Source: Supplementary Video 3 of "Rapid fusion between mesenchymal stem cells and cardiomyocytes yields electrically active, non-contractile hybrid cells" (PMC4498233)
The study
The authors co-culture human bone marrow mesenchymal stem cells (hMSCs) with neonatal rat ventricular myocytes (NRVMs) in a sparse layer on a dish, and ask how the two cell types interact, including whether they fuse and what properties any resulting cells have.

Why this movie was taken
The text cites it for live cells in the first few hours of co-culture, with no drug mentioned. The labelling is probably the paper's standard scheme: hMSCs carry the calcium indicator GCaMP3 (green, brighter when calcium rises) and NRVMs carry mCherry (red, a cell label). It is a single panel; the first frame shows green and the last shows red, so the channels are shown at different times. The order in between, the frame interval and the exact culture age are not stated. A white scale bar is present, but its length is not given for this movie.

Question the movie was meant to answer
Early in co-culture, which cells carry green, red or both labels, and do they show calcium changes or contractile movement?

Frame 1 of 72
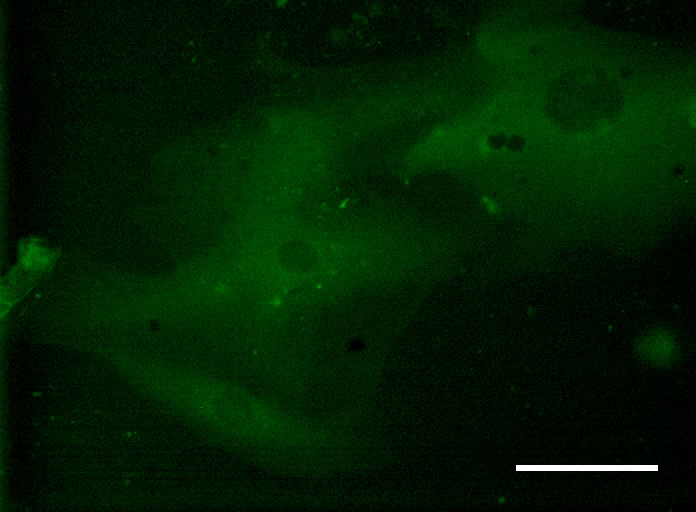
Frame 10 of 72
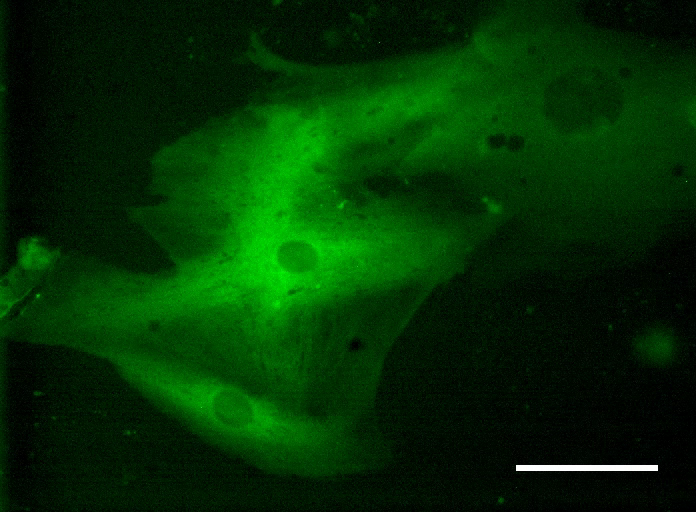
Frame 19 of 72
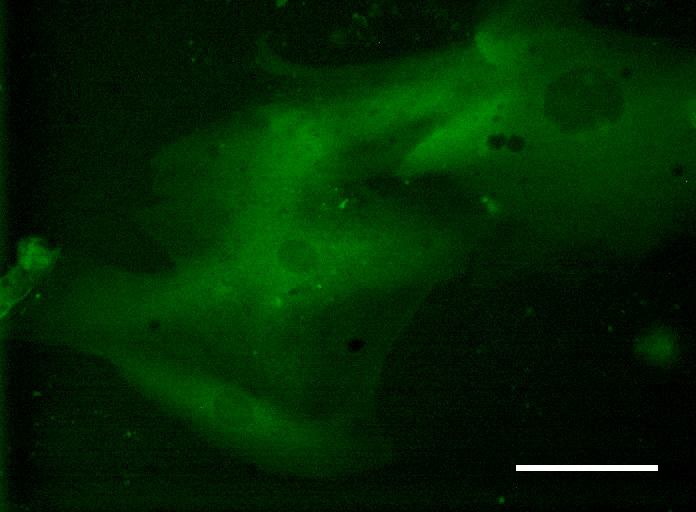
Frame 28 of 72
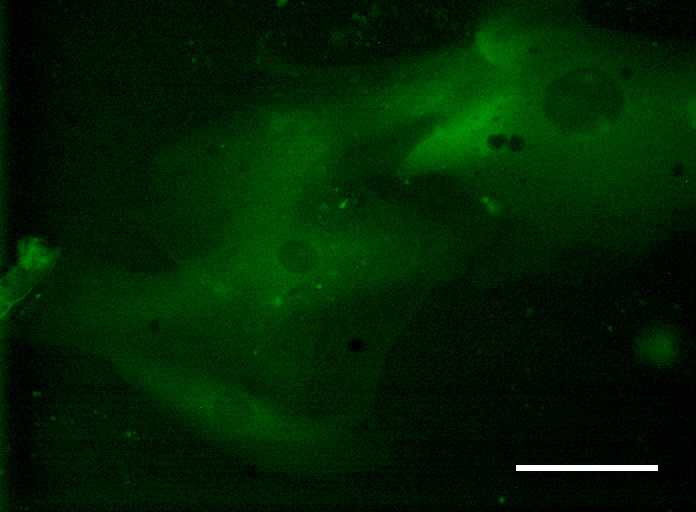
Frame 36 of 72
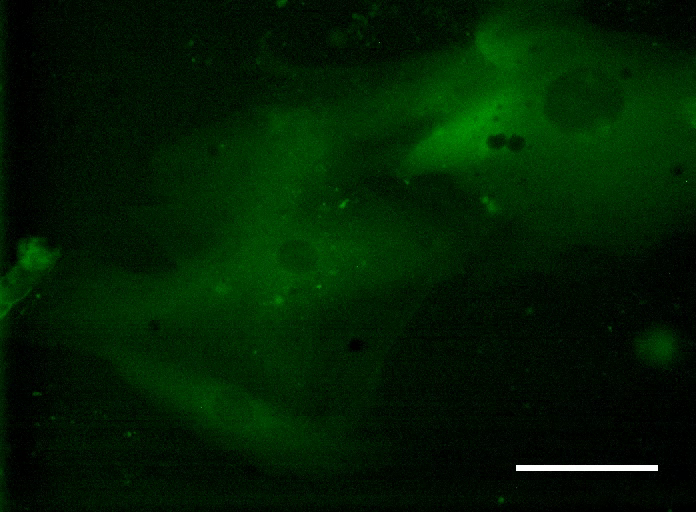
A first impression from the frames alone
The central and spindle-shaped 'cells' may be one binucleate cell. Seen: at peak GCaMP3 (frames 7 to 11) a thin fan of cytoplasm joins the two nuclear regions. Its outer edge runs from the central cell's pointed end down to the spindle's end, with no obvious border inside it. Both nuclear regions rise by frame 5 and decay together. Inference: a single binucleate cell, possibly a heterokaryon, would explain the synchrony without coupling between cells. Two overlapping cells, or cells joined by gap junctions, remain possible, and so does an ordinary binucleate hMSC.

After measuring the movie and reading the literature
Two neighbouring nuclei, possibly one fused heart-stem cell
In one movie, two small nuclei sit in a continuous-looking sheet of green cytoplasm that shows one shared calcium flash, as expected for the multinucleate stem cell-heart cell hybrids this paper describes, but a visible step beside one nucleus means the movie cannot show whether it is one cell or two.

The tests that would decide this, a membrane label, a z-stack, bleaching of one side or species-specific nuclear labels, cannot be done on the movie. Everything below rests on one structure, one calcium flash and one movie.

A broad central cell and a spindle below it both carry the stem cell's calcium indicator. The sheet joining them is real, with fibres, a sharp outer edge and a peak signal several times the off-cell level. Central body, sheet and spindle flash and decay together, within 0.027 rms, while the upper arm is measurably slower at 0.134. The spindle's small lag is no larger than that of the central cell's own far end. Both nuclear regions also contain the cardiomyocyte's red label. Both nuclei are about 13 µm wide, half the 25 µm of the green neighbour that does not flash.

'No obvious border' fails. At 4 of 4 positions along the spindle's upper margin there is a dip and then a step, in the range of the spindle's own free edge. It could be a membrane or the flank of a thick body; widefield images cannot say.

Synchrony proves little, because separate regions in Video 1 flash in the same frame, and kinetic matching hardly separates one cell from two. Motion does not help: my earlier statement that the spindle barely moves came from a method that also missed movement elsewhere, and local patches show both regions moving.

The stronger argument is indirect. The authors call this an early fused cell, find two or more nuclei in fused cells up to 12 hours, and see flashing in only 1.3% of unfused stem cells. Two separate one-nucleus hybrids would be unusual, unless a nucleus is hidden. I put one shared cytoplasm at 55% and two overlapping or coupled hybrids at 35%.

If it is one cell, it illustrates a published result. Hybrids here mostly have two or three nuclei, and Fig. S8B shows two rat nuclei with one human. Double-nuclei hybrids were also reported in rat cell pairs (PMC3572044). What is left is an unannotated example.

One side observation remains. Towards the large-nucleus cell the calcium rise comes later and shrinks, peaking at frame 7 near the centre and about frame 30 at the boundary. Calcium seeping into a passive stem-cell part would fit, and the source says flashing takes 2-3 hours to spread there. But a contracting red body overlaps that stretch, gap junctions are not excluded, and there is one flash only.

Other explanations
(a) Two fused cells overlapping or abutting, made synchronous by coupling through the NRVM layer: about 35%. For: the step at 4 of 4 positions; separate regions in Video 1 flash in the same frame; the authors report Cx43 and N-cadherin between fused cells and NRVMs. Against: the common outer edge of the sheet, and mononucleate fused cells being rare. (b) One cell whose two nuclei come from a binucleate NRVM: about 5%. The nuclei are 59 µm apart and the authors say their NRVMs are mostly mononuclear. (c) Ordinary unfused binucleate hMSC: about 3%. Both regions flash and carry red, and the nuclei are small. (d) Blur, glare or drift producing the sheet: about 2%. The sheet has fibres and a sharp free edge.

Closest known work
Nearest is the source itself, PMC4498233 (opened): same system, with fused cells counted as mostly 2-3-nucleus heterokaryons. What is left over is only that this cell's two nuclei are not annotated, and the delayed rise along its arm. PMC3572044 (opened, passages): rat MSC-cardiomyocyte pairs with double-nuclei, mixed-label cells at 0-6.3% and partial fusion with mitochondrial transfer; same kind of hybrid, different labels, no calcium imaging in the passages read. PMC9712539 (opened, passages): binucleate human MSCs without fusion during neural-like differentiation; relevant only to rival (c). PMC3369562 (not opened; abstract opening): VSV-G-directed MSC-cardiomyocyte fusion.

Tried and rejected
Synchrony as proof of one cell: rejected, separate Video 1 regions rise in the same frame. Kinetic matching as proof: discriminates poorly. Red/green ratio as a test of shared cytoplasm: too affected by glare and a weak red signal in the sheet. Motion: in my first report I said the spindle barely moves (0.16 px). I withdraw that. The same large-box method also gave about 0.04 px on the upper-left NRVM box, and local patches show the spindle moving 0.1-1.0 px and the central body 0.4-2.5 px in both beats. In the local method a known shift of (0.8,-1.2) came back as (0.76,-0.99), and a patch on supposedly still holes gave up to 0.45 px. Motion therefore does not separate one cell from two. Two scripts failed and were rerun (39, 41). Two searches aimed at slow calcium spread gave nothing matching.

